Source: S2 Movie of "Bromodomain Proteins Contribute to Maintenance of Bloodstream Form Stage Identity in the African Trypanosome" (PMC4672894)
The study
The authors treat cultured bloodstream-form Trypanosoma brucei (Lister 427) with I-BET151, a small-molecule bromodomain inhibitor, or deplete individual bromodomain proteins, and examine gene expression, surface proteins, handling of surface-bound antibody, growth and infection of mice.

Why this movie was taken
It accompanies an assay of whether the parasites take up antibody bound to their surface, a process that earlier work linked to cell movement. It shows live cells of the L224 line after 3 days in I-BET151 (20 µM in DMSO), free in medium in a glass-bottom dish. A companion movie, S1, shows DMSO-treated control cells. Single panel, greyscale, apparently transmitted light; no fluorescent marker is mentioned. Imaged on a DeltaVision system with an inverted Olympus IX-70 microscope. There are 500 frames; the methods give 1 ms intervals, but no clock is printed, so the real frame rate is uncertain. Scale bar 15 µm.

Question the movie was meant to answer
How do trypanosomes treated with I-BET151 for 3 days move in medium, compared with control cells?

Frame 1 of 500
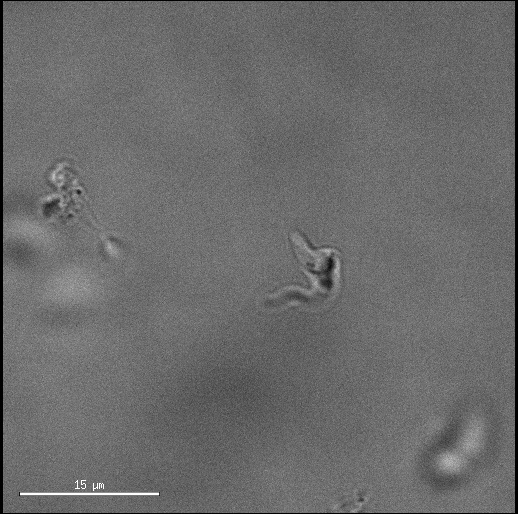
Bloodstream-form *Trypanosoma brucei* swims with a single flagellum that leaves the flagellar pocket near the posterior end and runs forward attached along the body. In earlier work, waves travelling mainly from its tip toward its base bend the whole cell and pull it forward, flagellar tip leading. That swimming also serves immune evasion: flow over the dense variant surface glycoprotein (VSG) coat drags antibody-bound VSG backward to the pocket, the main site of endocytosis. I-BET151 targets bromodomains, which read acetylated chromatin, so any effect on motility after three days would probably come through altered gene expression. The test is whether treated cells still beat and swim, since immobility alone could impair antibody clearance.

The central trypanosome is sharply folded, with a blunt arm on one side and a thin, wavy extension on the other that is probably the flagellated anterior. Its contour, roughly 16 µm, fits a slender parasite, and the bend suggests a flexible cell caught mid-beat, though a fixed deformity would look the same in one frame. Other probable cells lie outside the focal plane, as expected in suspension. The granular clump with a thin tether may be a damaged cell or debris. Movement, and any difference from controls, cannot yet be judged.

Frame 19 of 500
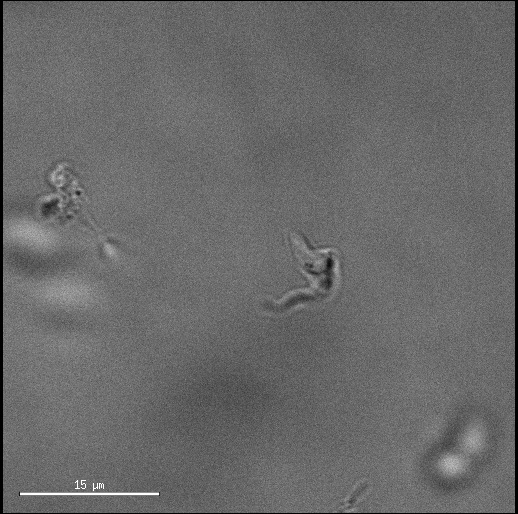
The central trypanosome is alive and beating, so three days in I-BET151 have not abolished its motility. Along its thin, probably anterior end, two opposite bends both shift toward the cell body: the one nearer the body moves about 1 µm closer to it within roughly 17 frames and the more distal one follows, while the thicker folded body stays in place. This is the order expected of a tip-to-base wave, produced as dynein-driven sliding of axonemal microtubules switches progressively along the axoneme, and it argues against the fully fixed deformity considered earlier. The arm also seems to lengthen slightly, so part of it is probably tilting into focus, but that alone would not carry bends closer to the body.

Other parasites also move: a slender process extends into view at the lower edge, and the defocused cells change outline, probably by bending or rotating. The granular clump keeps its shape and position, making general drift or flow an unlikely cause and supporting its reading as debris or a dead cell. If frames are 1 ms apart, only about 18 ms have passed, too short for the lack of net travel to indicate impaired swimming.

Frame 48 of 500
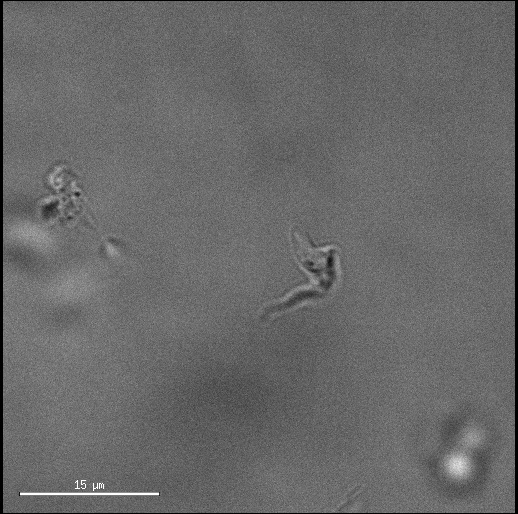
The central trypanosome continues a tip-to-base beat in its thin, probably anterior end while its folded body stays almost in place. The bend already present in mid-arm moves another 0.6 µm or so toward the body by about frame 40 and flattens as it goes. From about frame 28 an opposite bend appears at the tip and also moves inward, reaching 1.6 µm from the tip by frame 48, as the upturned tip swings through to the other side. A new bend starting distally behind an older one that is dying out fits progressive dynein switching along the axoneme, with the wave weakening before it reaches the thick body. The fold there persists and its corner sharpens slightly; it may be a slower bend or a stiff region, and this interval cannot separate them.

The out-of-focus pair of bright lobes turns gradually, one lobe brightening as the other dims, probably a cell, or two joined cells, rotating or tilting in depth. The process at the lower edge fades and partly leaves view, while the granular clump barely changes. At 1 ms per frame this spans about 29 ms, perhaps half a beat at rates reported for untreated cells, so neither slow beating nor failed swimming can be inferred.

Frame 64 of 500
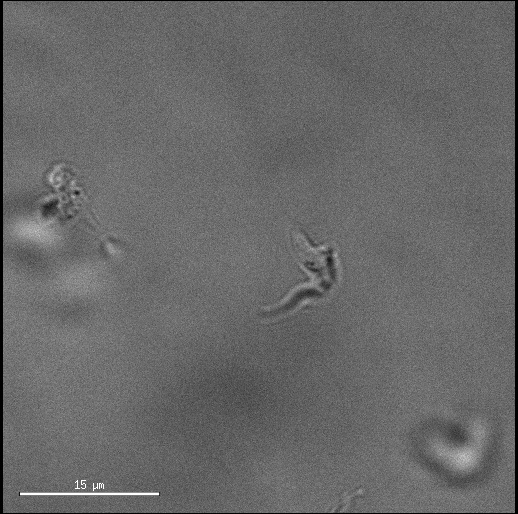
The central trypanosome reverses the bend in its thin, probably anterior arm, so its motor is switching between opposite bends rather than relaxing once. The tip, which pointed away from the cell's folded side, swings back until it lies flatter, and the nearly straight arm becomes a shallow S. Alternating dynein activity on opposite sides of the axoneme would produce this. The new curve is clearest in the distal part, consistent with a bend starting near the tip, but its travel toward the body is not yet shown. The main fold persists without net travel.

The process at the lower edge also goes from nearly straight to wavy, so beating is not confined to one treated cell. The defocused two-lobed object opens gradually into a continuous curve, making one bent, turning cell more likely than the joined pair suggested earlier. Bending machinery clearly works after three days of I-BET151; whether it drives normal swimming still needs longer tracking and the control.

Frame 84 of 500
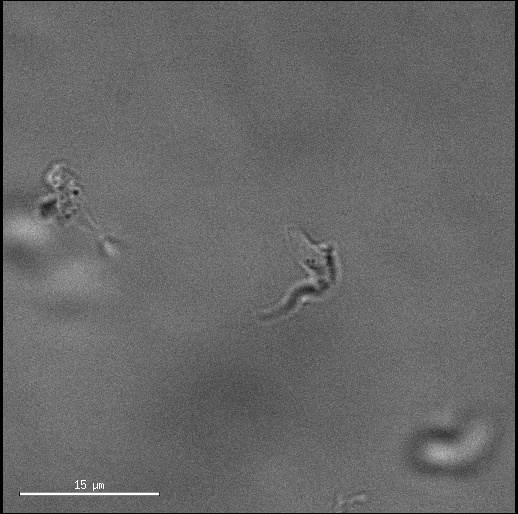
The central trypanosome deepens the S-bend in its thin, probably anterior arm, so the axoneme is still actively bending the cell. At frame 64 the new curve was clearest toward the tip. Now the part joining the folded body is more sharply bent, while the tip has dipped only slightly. This fits a bend passing from tip toward base, the direction of forward swimming in untreated cells, but a standing bend growing in place would look similar. The blunt arm fades and tilts outward a little, probably rocking in depth as the beat pushes against it. The main fold holds and the cell gains no ground.

The defocused neighbour opens from a tight V into a broad crescent, mostly early in the interval, which supports one flexible cell unbending, perhaps while rolling. The process at the lower edge lowers its tip and takes a hooked shape. Bending thus continues in several treated cells, but about 20 ms, if frames are 1 ms apart, cannot show whether it yields normal propulsion.

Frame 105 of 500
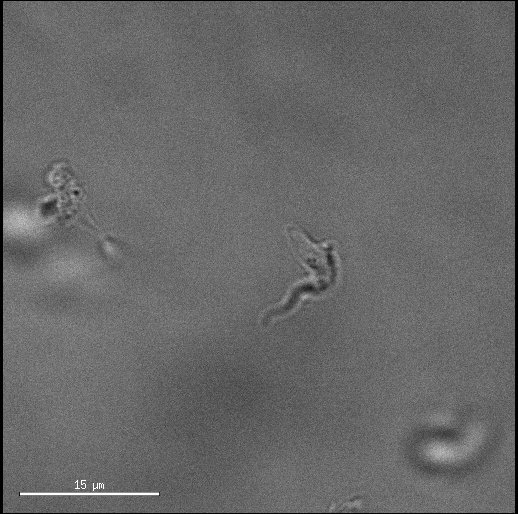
The central trypanosome throws the tip of its thin, probably anterior arm outward and then quickly back, so it is beating repeatedly rather than making one slow flexion. The tip curls outward by about 1.2 µm until about frame 95, deepening the bend behind it. It then swings down about 1.6 µm by frame 105 into a small hook. A fresh bend appearing distally behind an older one again fits waves starting at the tip, although the older bend stays about 4 µm from the body here and begins to flatten. The previous downstroke passed its midpoint near frame 37 and this one near frame 99. That spacing of roughly 62 frames would be about 16 beats per second if frames are 1 ms apart, within the 18.3 ± 2.5 Hz reported for untreated forward swimmers [PMC3499580], but one cycle is weak evidence.

The blunt arm sharpens, probably rocking back into focus, while the main fold persists without net travel. The defocused neighbour curls slightly tighter, reversing its earlier opening, and the edge process sinks partly out of view.

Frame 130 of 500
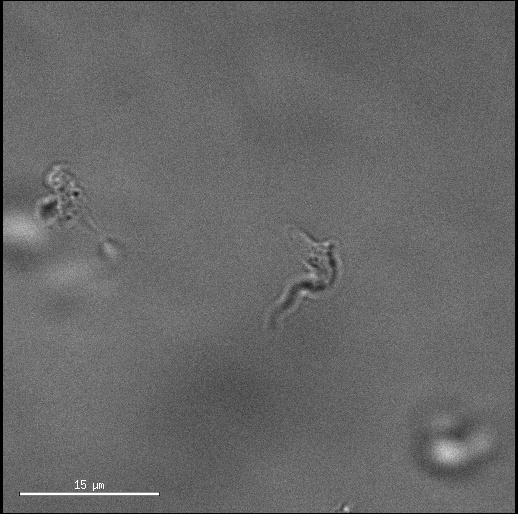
The central trypanosome finishes the downstroke of its thin, probably anterior arm and then holds it, with the tip reaching its lowest position by about frame 112 to 121 and changing little afterward. The distal hook seen at frame 105 deepens into the sharpest bend of the outer arm and settles about 1.5 µm from the tip, about 0.9 µm further in than where it was near frame 100. The older, opposite bend in mid-arm flattens out over the same frames, leaving a straighter stretch between the distal hook and the bend where the arm meets the folded body. The new bend therefore starts near the tip and advances a short way, then stands still, as if dynein switching stops spreading along the axoneme before reaching the thick body.

One edge of the blunt arm fades, probably as the cell tilts in depth; the fold persists and the cell still makes no net progress. The defocused neighbour's crescent gradually breaks into unequal lobes, consistent with rolling, and the edge process shrinks to a spot, mostly out of view.

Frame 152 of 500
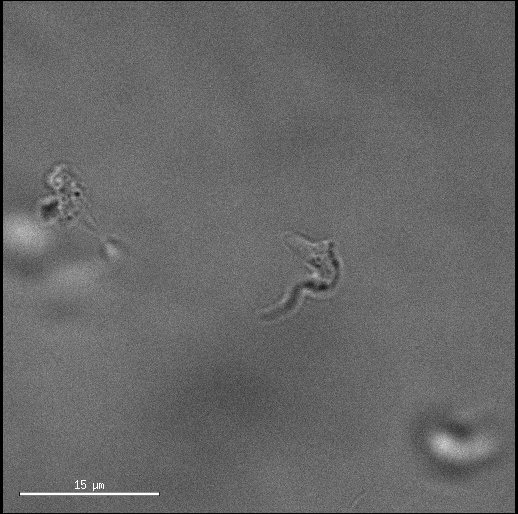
The central trypanosome ends one stroke of its thin, probably anterior arm and starts the opposite one, so its axoneme keeps switching the direction of bending. The tip holds its lowered position until about frame 135, then swings outward by nearly 2 µm. The distal hook unbends by about frame 140 and an opposite curl begins near the tip by frame 152, while the bend next to the folded body remains. The new curvature is clearest toward the tip, as at the frame 64 reversal, which favours bends starting distally.

The previous outward swing began near frame 84, so about 50 frames separate the two, and the two downstrokes before this were about 62 frames apart. A cycle of 50 to 60 frames would be roughly 16 to 20 beats per second if frames are 1 ms apart, close to untreated cells [PMC3499580], so this stretch gives no sign of slowing by the drug, though the frame rate is uncertain.

The blunt arm regains both edges, probably rocking back into focus, but the cell makes no clear headway. The defocused neighbour's lobes rejoin into a crescent that then flattens, consistent with continued bending and rolling.

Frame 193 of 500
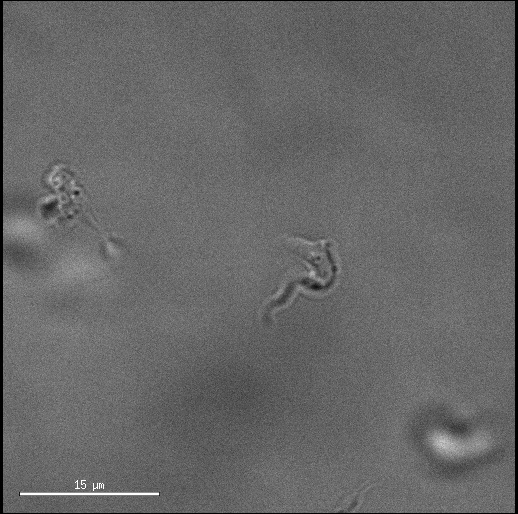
The central trypanosome completes its outward stroke and throws the thin, probably anterior tip back the other way, keeping time with its previous beat. The tip curls outward until about frame 158, swings down about 2.4 µm by frame 173, then stays lowered to frame 193. Both the outward peaks (near frames 95 and 158) and the downstrokes (near 99 and 163) are about 63 frames apart, so the beat has been fairly regular so far, a quick stroke followed by a hold. During the outward stroke the curl moves from about 2 to 2.7 µm from the tip and then fades, so again a tip-started bend travels only a short way toward the body.

The blunt arm loses its lower edge, probably tilting, but the fold persists without net travel. At speeds reported for untreated cells in culture, 0.2 s would yield only a few micrometres at most, so poor propulsion is not established. The defocused neighbour straightens, then bends again, and the edge process returns to view, so several treated cells remain active.

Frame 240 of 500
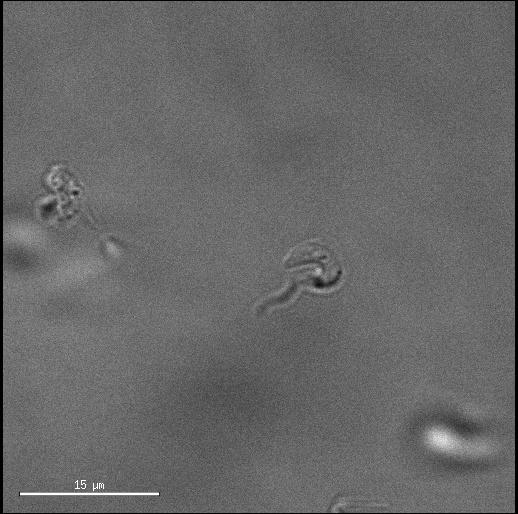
The central trypanosome now bends its thick, folded body, which earlier notes described as persistently folded and possibly stiff. Between frames 193 and about 224 the free end of the blunt, probably posterior arm swings roughly 3 µm toward the thin arm. The angular corner rounds into a dome, and the cell then largely holds this shape to frame 240. That region is therefore probably pliable and could be driven by the flagellum attached along it, as if the beat had reached the posterior body. Rolling about the long axis could produce much of the same outline, so active curling is not certain.

The thin arm meanwhile lifts its tip slowly, by about 1.5 µm over the whole interval, without the quick strokes seen before, so the rhythm of roughly 63 frames per beat has lapsed. The cell still gains almost no ground. The defocused neighbour gradually opens from a deep crescent to a flatter one, and the edge process tilts over and becomes hooked, so bending again extends beyond one treated cell.

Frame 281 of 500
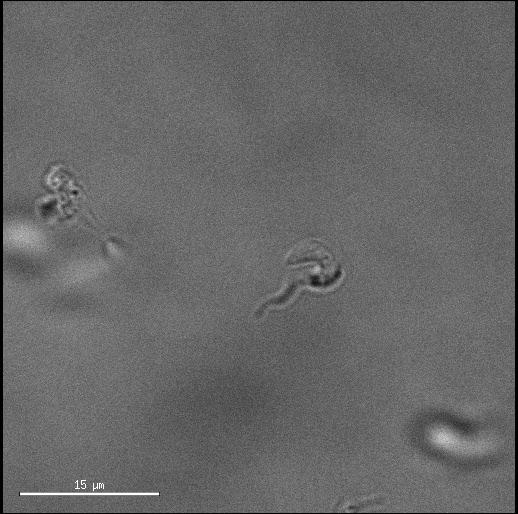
The central trypanosome nearly stops beating over this interval, holding its rounded, folded body and shallowly waved thin arm while the tip dips by about 0.5 µm at most. Earlier strokes swept the tip across in roughly 7 to 14 frames, so 40 quiet frames mark a real pause, probably with dynein activity no longer switching between sides of the axoneme. The domed body has now held since about frame 224. That weakens my suggestion that a beat had reached the posterior, since a travelling bend should have moved on; a roll into a new posture fits better.

Other treated cells still move: the edge process loses its hook, then tilts upward, and the defocused neighbour curls modestly late on. The pause therefore belongs to this cell. Untreated bloodstream forms also swim intermittently, so a drug effect cannot be assumed, and contact with the glass could contribute to the lack of travel.

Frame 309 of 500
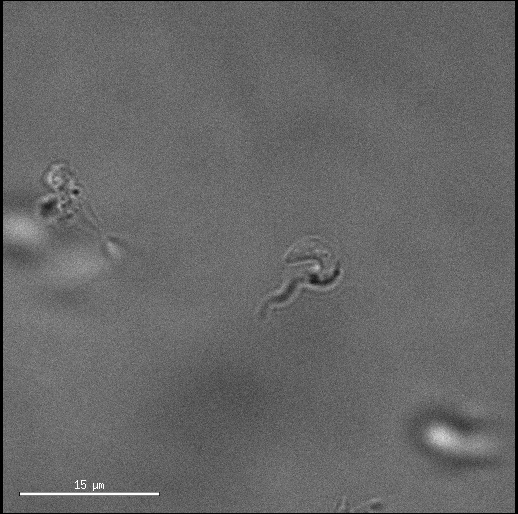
The central trypanosome stays close to its paused state, with only a slow, small change in its thin, probably anterior arm. Late in the interval the tip turns downward by about 0.5 µm and fades, so the arm's shallow wave becomes a slightly stronger S. This could be a new distal bend starting or the tip tilting out of focus, but it is far from the rapid strokes seen earlier. With the quiet spell before it, the lull now spans roughly 70 frames. The domed body narrows slightly and its rim separates from the darker lower curve, which fits a small roll better than active bending. The cell makes no clear headway.

The edge process, by contrast, goes from a nearly straight line to a trough with only its two ends in view, mostly between about frames 295 and 300. Another treated cell can therefore still bend quickly, so I-BET151 has not slowed every cell uniformly. The defocused neighbour barely changes.

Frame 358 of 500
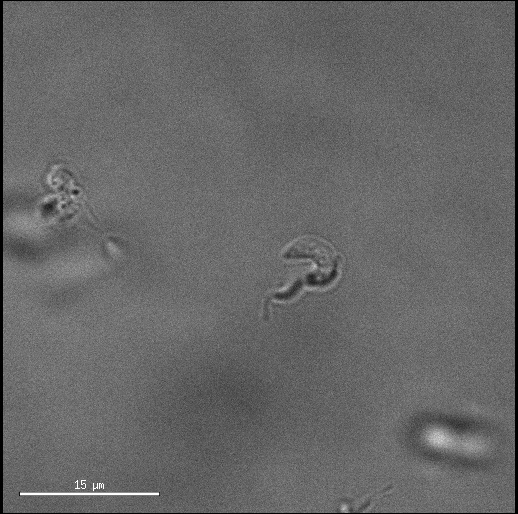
The central trypanosome slowly forms a sharper bend near the tip of its thin, probably anterior arm, without resuming the quick strokes seen earlier. Around frame 309 the distal arm sloped gently. By frame 358 its last 2 µm or so turns abruptly off a straighter, thicker-looking middle section, with most of the change after about frame 333. The tip stays visible, so a real distal bend now looks more likely than simple tilting out of focus. It remains near the tip, probably reflecting weak or local dynein activity rather than a full travelling wave. The dome's rim rejoins the lower curve, probably as the earlier small roll reverses, and the cell makes no clear headway.

Other treated cells keep moving: the edge process passes from a trough to a V and then a straight, tilted rod, and the defocused neighbour straightens late on. The central cell's sluggishness, now lasting roughly 120 frames, therefore still cannot stand for the treated population.

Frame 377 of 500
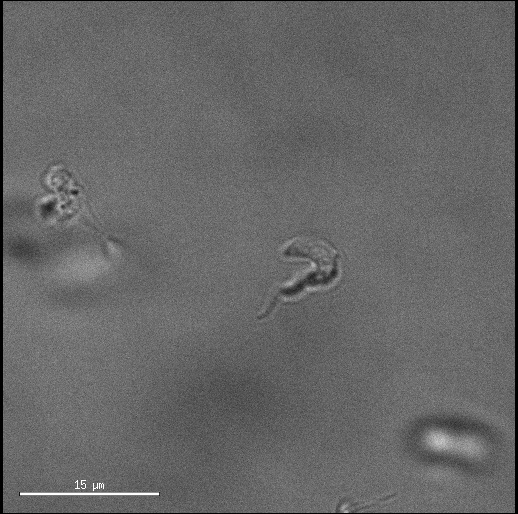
The central trypanosome now passes its distal bend toward the cell body, as the bends in the first 40 or so frames did, so tip-to-base propagation has resumed after the long lull. At frame 358 the bend lay about 2.3 µm from the tip of the thin, probably anterior arm. By frame 377 it is nearly 4 µm from the tip, while the tip swings outward and begins to curl the other way. Only about 1 µm of that change is the bend moving closer to the body; the rest is the segment beyond it lengthening, probably as the tip tilts into the focal plane. Progressive switching of dynein activity along the axoneme would explain the shift, so the lull looks more like slow, weak beating than arrest. The blunt arm lifts slightly, opening the fold, but the cell gains no ground.

A strongly defocused object beside the granular clump loses its far lobe, probably as another cell bends or tilts, while the clump stays put. The edge process lowers slightly and the defocused neighbour barely changes.

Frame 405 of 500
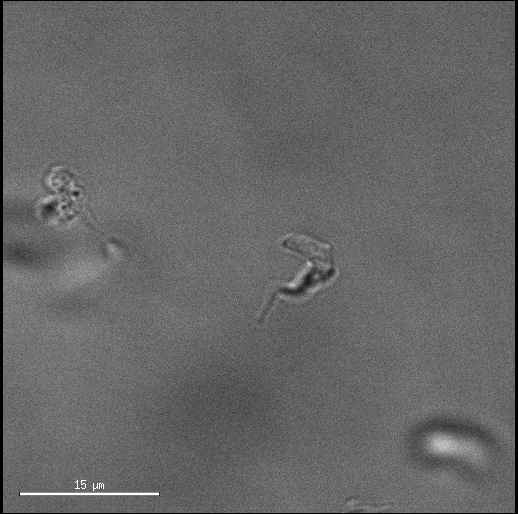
The central trypanosome opens its thick, folded body again while the tip of its thin, probably anterior arm finishes a small stroke. The outward-curled tip straightens fairly quickly between frames 386 and 391, then holds. The bend behind it sharpens into a kink but stays roughly 3.5 µm from the tip, so the travelling wave seen at frame 377 has not clearly advanced. It may have stalled where the thin arm meets stiffer, thicker cell body, perhaps near the start of the free flagellum.

The dome becomes an angular fold as the blunt, probably posterior arm lifts by about 1 µm and straightens, partly reversing the curl that formed before frame 224. That region is therefore not locked in shape, though unbending and rolling back remain hard to separate. The cell still makes no clear headway.

The defocused neighbour bends gradually from nearly straight into a crescent, and the edge process sinks almost out of view, then reappears flatter, so activity persists in other treated cells.

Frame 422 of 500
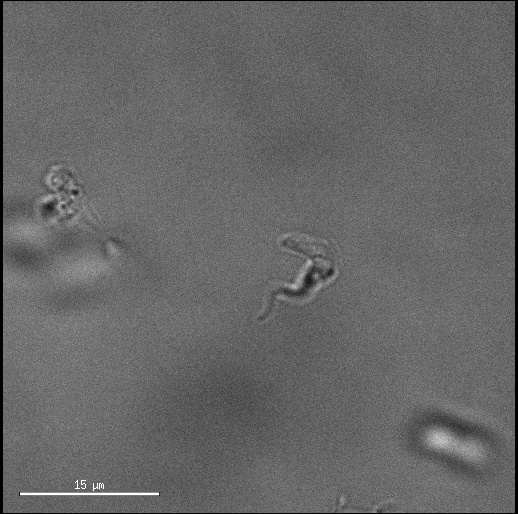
The central trypanosome starts another bend at the tip of its thin, probably anterior arm, so its axoneme is again producing successive bends after the long lull. The distal arm stays nearly straight until about frame 413, then its tip curls outward and gives the arm a shallow S by frame 422. The older kink nearer the body sharpens from roughly 63 to 75 degrees but hardly moves, so renewed dynein switching at the tip is better supported than a wave travelling to the base. The blunt, probably posterior arm looks slimmer and the fold's outer rim fades, more likely from a slight roll than active bending. The cell still makes no clear headway.

The strongly defocused object beside the granular clump regains its far lobe from about frame 416, reversing the loss seen at frame 377. That supports a live cell bending or tilting back and forth. The defocused neighbour straightens from a crescent into a rod, and the edge process lifts both ends around a sunken middle, so bending continues across several treated cells.

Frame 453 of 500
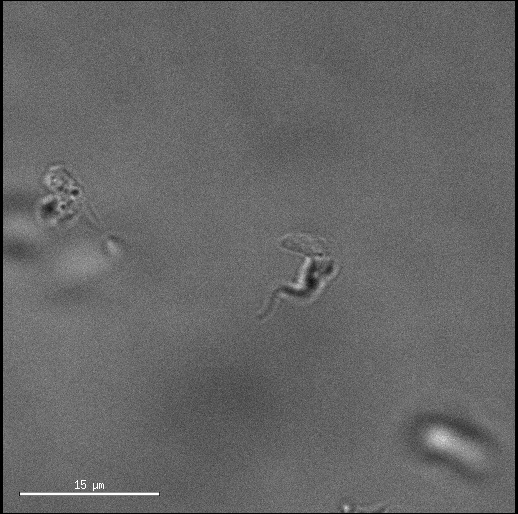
The central trypanosome is still switching bends at the tip of its thin, probably anterior arm, but with small strokes that do not carry it anywhere. The outward curl deepens a little further to about frame 427, then flicks back about 0.6 µm by frame 432. The distal arm stays nearly straight through about frame 448, and the tip then curls outward again by frame 453. Each of these moves the tip only 0.3 to 0.6 µm, so tilting may contribute. The older kink nearer the body holds at roughly 70 to 80 degrees without advancing. Dynein switching therefore probably remains mostly distal, with little bending reaching the thick body.

The blunt, probably posterior arm broadens into a lens-like outline and its junction with the darker body becomes more distinct, better explained by rolling than by a stroke. The defocused neighbour gradually bends from a rod into a shallow crescent as one end dims, and the edge process sinks until a bright end and a faint line remain. Both treated cells are still moving, without clear travel.

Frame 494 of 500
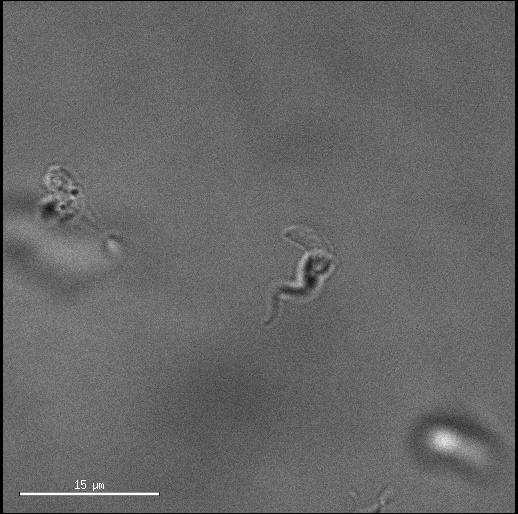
The central trypanosome completes and then reverses the small stroke at its thin, probably anterior tip and opens its folded body, so its beat still rocks the cell without carrying it forward. The tip curls further outward until about frame 460, swings back about 1.2 µm by frame 480, then holds. This outward peak comes about 33 frames after the one near frame 427. The kink behind it stays put and sharpens slightly, so no wave can be followed toward the base. The blunt, probably posterior arm lifts about 1 µm and slims more gradually, through unbending, rolling or both.

The strongly defocused object beside the granular clump joins its two lobes into one band between about frames 480 and 487, making one elongated, bending or levelling cell likelier than two. The edge process repeatedly rises and sinks, ending as a V, while the defocused neighbour bends only slightly.

After three days of I-BET151, several cells therefore remain motile. The central cell's uneven beating and lack of travel could reflect drug, glass contact or normal tumbling; only the control and a reliable frame rate can separate these.

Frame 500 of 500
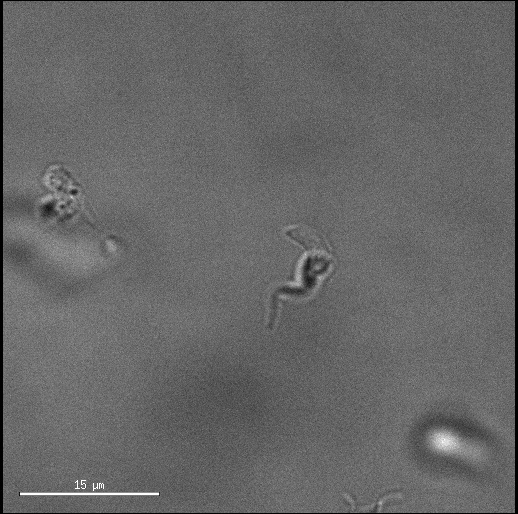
The central trypanosome is still beating as the movie ends. The tip of its thin, probably anterior arm moves roughly 0.5 µm over six frames, and the slight distal curl straightens. The kink nearer the body stays in place, now the arm's main bend, so dynein-driven bending again seems mostly distal, with no wave followed toward the base. The blunt, probably posterior arm lifts only a few tenths of a micrometre, which slight rolling could explain.

The edge process opens from a narrow V into a wider, flatter shape as its ends spread, showing another active treated cell, while the defocused neighbour barely changes.

Across the movie, cells treated with I-BET151 for three days keep flexible bodies and working bending machinery, so loss of motility is not a necessary result of treatment. The central cell's beat weakens after two regular cycles, and its outline shifts only about 1 µm. In control movie S1 the central cell sends bends from tip to posterior end and shifts about 5 µm, so this treated cell is clearly more sluggish. The treated cell at the edge, however, changes shape as fast as control cells, so one subdued cell cannot stand for the population. The flow that clears antibody was not measured.

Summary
Bloodstream-form *T. brucei* bends its body with an attached flagellum, in which dynein slides the axonemal microtubules. In earlier work, waves running from tip to base pulled the cell forward, and the resulting flow carried antibody-bound VSG to the flagellar pocket. After three days in I-BET151, the central cell still beats. In the first 40 or so frames, bends in its thin, probably anterior arm move about 1 µm toward the body, the clearest tip-to-base waves. Quick downstrokes of the tip pass near frames 37, 99 and 163, about 63 frames apart; later bends start at the tip, advance a short way and fade. After about frame 173 this rhythm lapses. Between frames 193 and 224 the thick body rounds, through bending or rolling, and only slow distal changes follow until another bend shifts toward the body (358–377). From then a kink stays nearly 4 µm from the tip while strokes of about 1 µm or less continue beyond it. The folded body reopens by frame 405, yet the cell ends almost where it began. Neighbouring cells also keep bending or turning.

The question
Treated trypanosomes remain motile, but the comparison with control is mixed. In S1, the central control cell sends bends from tip to posterior end, swings its anterior part roughly every 50 frames, reorients and shifts about 5 µm in 500 frames. The central treated cell beats almost as often for two cycles, then weakens; its waves are not seen to cross the thick body, and its outline shifts about 1 µm. Its shape takes about 37 frames to lose half its resemblance to itself, against 7 to 10 in three control cells. The treated cell at the lower edge, however, takes about 6 frames, as fast as controls, although only part of it is in view. Lively and sluggish cells therefore coexist, and one well-focused cell cannot show that the drug slows the population. If control cells beat at the reported 18 Hz [PMC3499580], 50 frames per beat supports a frame interval near the nominal 1 ms, so each movie lasts about half a second, too short to measure sustained swimming.

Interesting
First, the central cell's bends start at the tip but fade or stall before crossing its body, and from roughly frame 377 a kink stays put while the tip beyond it keeps bending. Waves may stall where a free flagellum meets a stiffer body, whereas control waves pass through. I am fairly confident of the stalling but not of its cause. Labelling the axoneme and cell body during high-speed three-dimensional imaging would test it.

Second, the central cell goes from regular quick strokes to a long lull while its neighbours move. Dynein switching may be intermittent in this cell, or glass contact may hinder it; untreated *T. brucei* also stops briefly [PMC4752354]. The lull is clear within this movie, but its cause is unknown. Longer, timestamped recordings of many treated and control cells, away from glass, would separate these.

Third, the thick body changes from angular fold to dome and back (frames 193–405). It may be pliable enough to bend under flagellar force, but rolling could give the same outline, so confidence is low. Surface labelling with fast volumetric imaging would distinguish them.

